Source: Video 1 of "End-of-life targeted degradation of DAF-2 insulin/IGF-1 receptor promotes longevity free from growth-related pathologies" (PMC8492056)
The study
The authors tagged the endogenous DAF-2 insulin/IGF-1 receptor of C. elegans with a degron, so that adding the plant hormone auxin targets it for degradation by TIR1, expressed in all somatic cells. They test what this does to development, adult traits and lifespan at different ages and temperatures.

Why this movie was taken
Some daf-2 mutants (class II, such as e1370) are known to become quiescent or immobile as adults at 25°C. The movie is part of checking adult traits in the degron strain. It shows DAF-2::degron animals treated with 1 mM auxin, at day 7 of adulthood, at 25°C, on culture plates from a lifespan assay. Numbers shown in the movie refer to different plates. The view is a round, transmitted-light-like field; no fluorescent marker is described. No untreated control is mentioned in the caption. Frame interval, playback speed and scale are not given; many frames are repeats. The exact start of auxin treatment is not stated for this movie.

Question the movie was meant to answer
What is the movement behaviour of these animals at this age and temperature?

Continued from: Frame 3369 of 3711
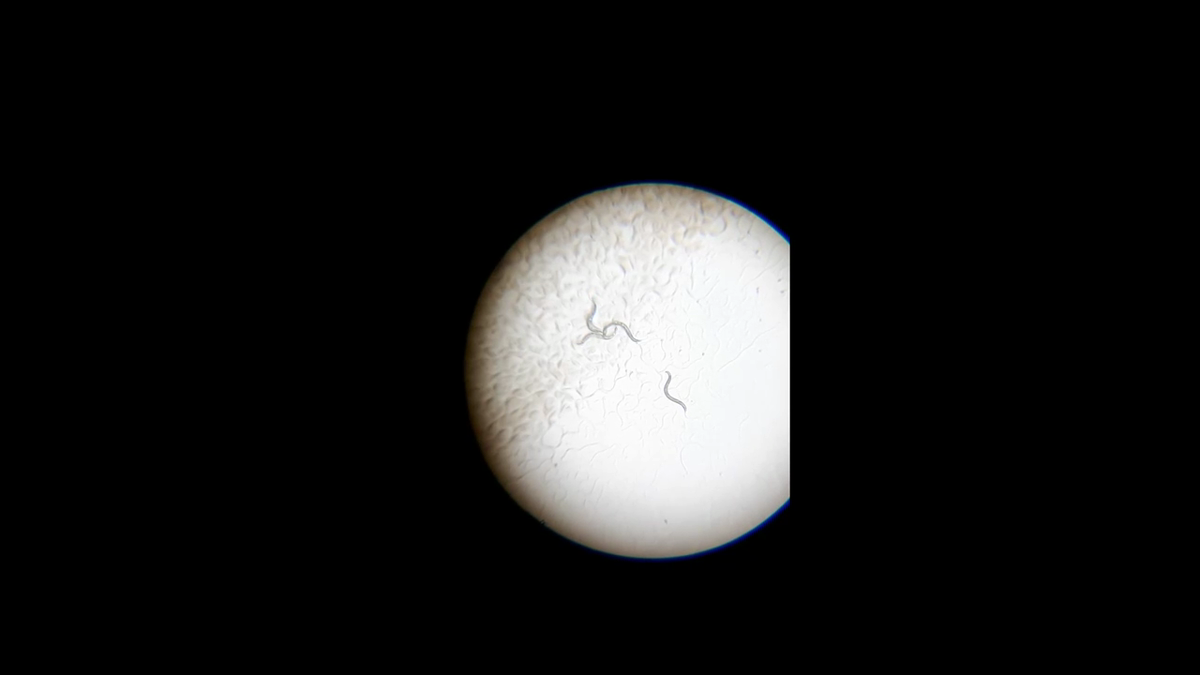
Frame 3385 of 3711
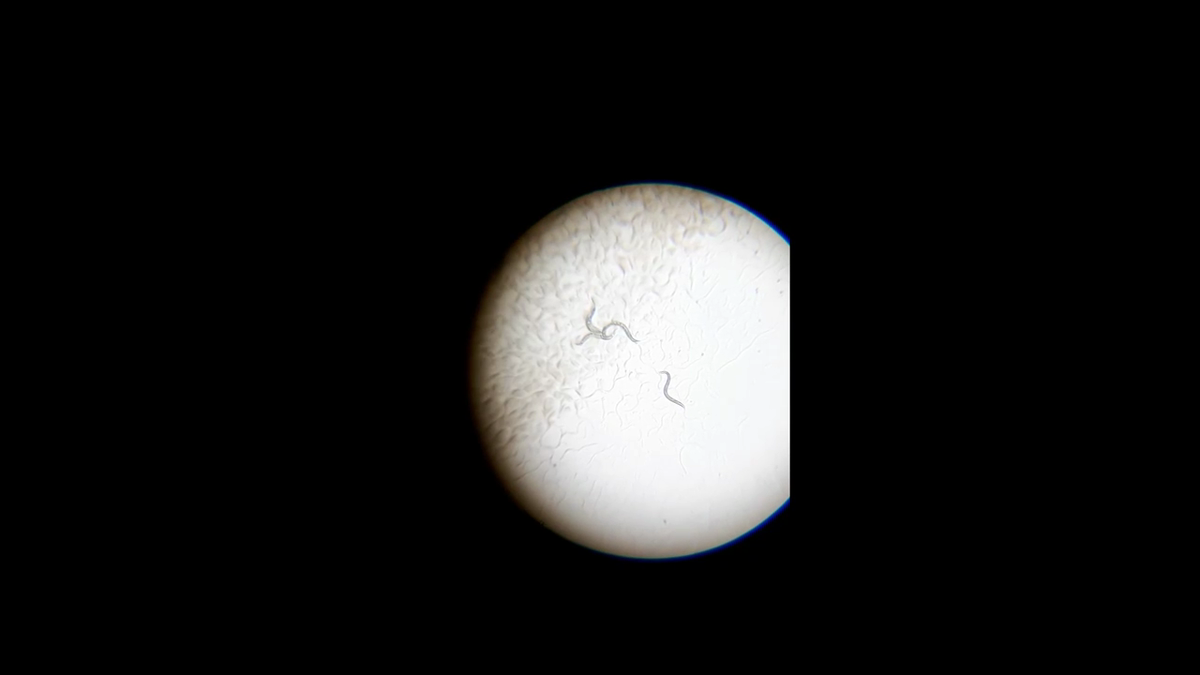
The lone worm continues its run back toward the food, so the restart after its near-stall was not a single twitch. Its trailing end is drawn forward by about a tenth of a body length while the grooves stay in place. Its leading tip swings over toward the lawn, deepening the bend just behind it, and the rest of the body slides along nearly the same S-curve. A new bend at the front with the trunk following suggests that motor neurons are still driving contraction along the body-wall muscle. The swing could begin a steer into the food or be one half of an ordinary undulation; the next counter-bend would help tell.

The clustered worms keep their bends and points of contact, with any sliding too small to separate from a pause. Since they were bending and sliding just before, this brief hold does not indicate quiescence.

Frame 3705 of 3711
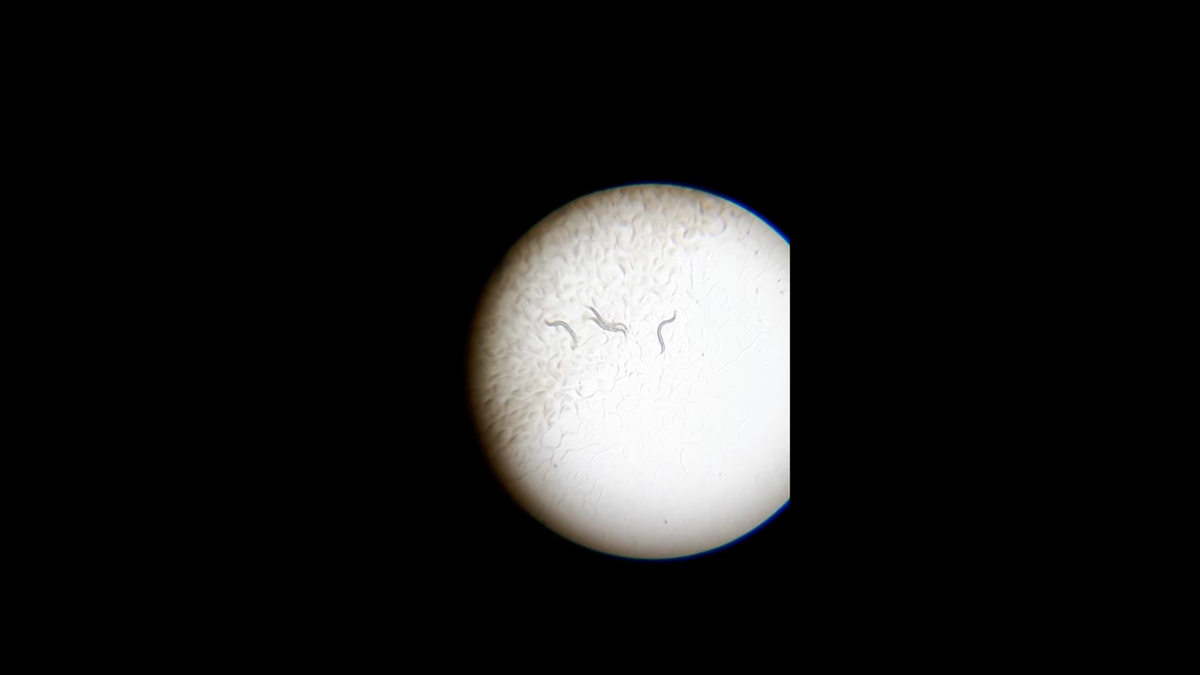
The cluster loosens as its members crawl, which settles that it held three adults. The one nearest the sparse agar slides outward until it separates, then moves back, so its outer end leads one stroke and trails the next, and it comes to lie alongside the middle worm. The third draws through a U-bend and leaves the contact for the lawn, with one stall before it pulls free and little travel afterward. Contact was therefore neither entanglement nor shared immobility.

The lone worm sustains its run for somewhat more than a body length at a nearly even pace. Its leading tip swings back away from the food, so the earlier swing was half an undulation, and the run now follows the lawn border, probably guided by food or oxygen cues.

Across three fields, animals seen long enough all moved, and several reversed or steered. This argues against persistent e1370-like immobility at day 7, but without a control, a time scale or a DAF-2 readout, milder slowing and the extent of depletion remain open.

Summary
DAF-2 insulin/IGF-1 receptor signalling restrains DAF-16/FOXO. In these adults, auxin should direct the tagged receptor to the proteasome, but no marker reports its loss. The visible output is locomotion, in which motor neurons alternate dorsal and ventral muscle contraction and push the worm along the agar.

On the first plate (frames 1–921), two worms crawled with no visible pause, and one steered through about a right angle. On the second (937–1841), five worms moved on or near the food. One backed along its track and later made a run. Another crawled onto the lawn, followed its border, backed briefly, stalled in a U and then reversed. A third slid almost out of view before its trailing tip came back in, probably by backing. Frames 1857–2769 replay this bout and add no animals. On the third plate (2777–3705), three touching worms slid past one another and loosened, while a lone worm crawled away, nearly stalled, then returned toward the food. Forward drive, probable backing and steering were therefore all working. Only frame numbers are available, so speeds cannot be given.

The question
These day-7 animals are mobile: they crawl, pause briefly, steer and change direction. All 11 that could be followed moved, by my count of two, five and four per field. The clearest evidence is sustained crawling in frames 33–921, movement of all five worms by frame 1113, reversal by frame 1841, and cluster sliding plus the lone worm's return in frames 3121–3705.

The movie clearly answers whether these animals are persistently immobile: they are not. It answers the broader question only partly. Without an untreated control, an e1370 comparison, a time scale or a DAF-2 readout, it cannot exclude slowing, intermittent quiescence or incomplete depletion, including in neurons. The missing control matters: in another DAF-2 degron strain, whole-body depletion lowered body-bend frequency at day 1 and raised it at day 13 relative to controls (PMC9381905), so the effect on vigour depends on age.

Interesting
1. The border worm stalled in a U, reversed by about three-quarters of a body length and set off along the border without an omega turn (frames 1585–1841). Its new heading was roughly at right angles to its run out of the food, and it had already backed briefly once at the same place. Border cues may favour backing over turning. The sequence is clear, but the cause is a guess from one animal. Count turn types at and away from borders, with and without auxin, and image AVA and AVB calcium.

2. Three worms stayed in contact at the food edge while crawling, then loosened (2777–3705). This could be weak aggregation, oxygen-guided bordering or chance. I am confident of the contact but not of any attraction. Compare contact times with random encounters, varying oxygen, lawn thickness and *npr-1*.

3. The lone worm crawled away from the food by most of a body length, stalled, then returned with its other end leading (2777–3705). This could be food-guided backing or an undirected reversal. The switch is clear, but head identity and cause are not. Film at higher magnification and score return rates with food present or removed, with and without auxin.

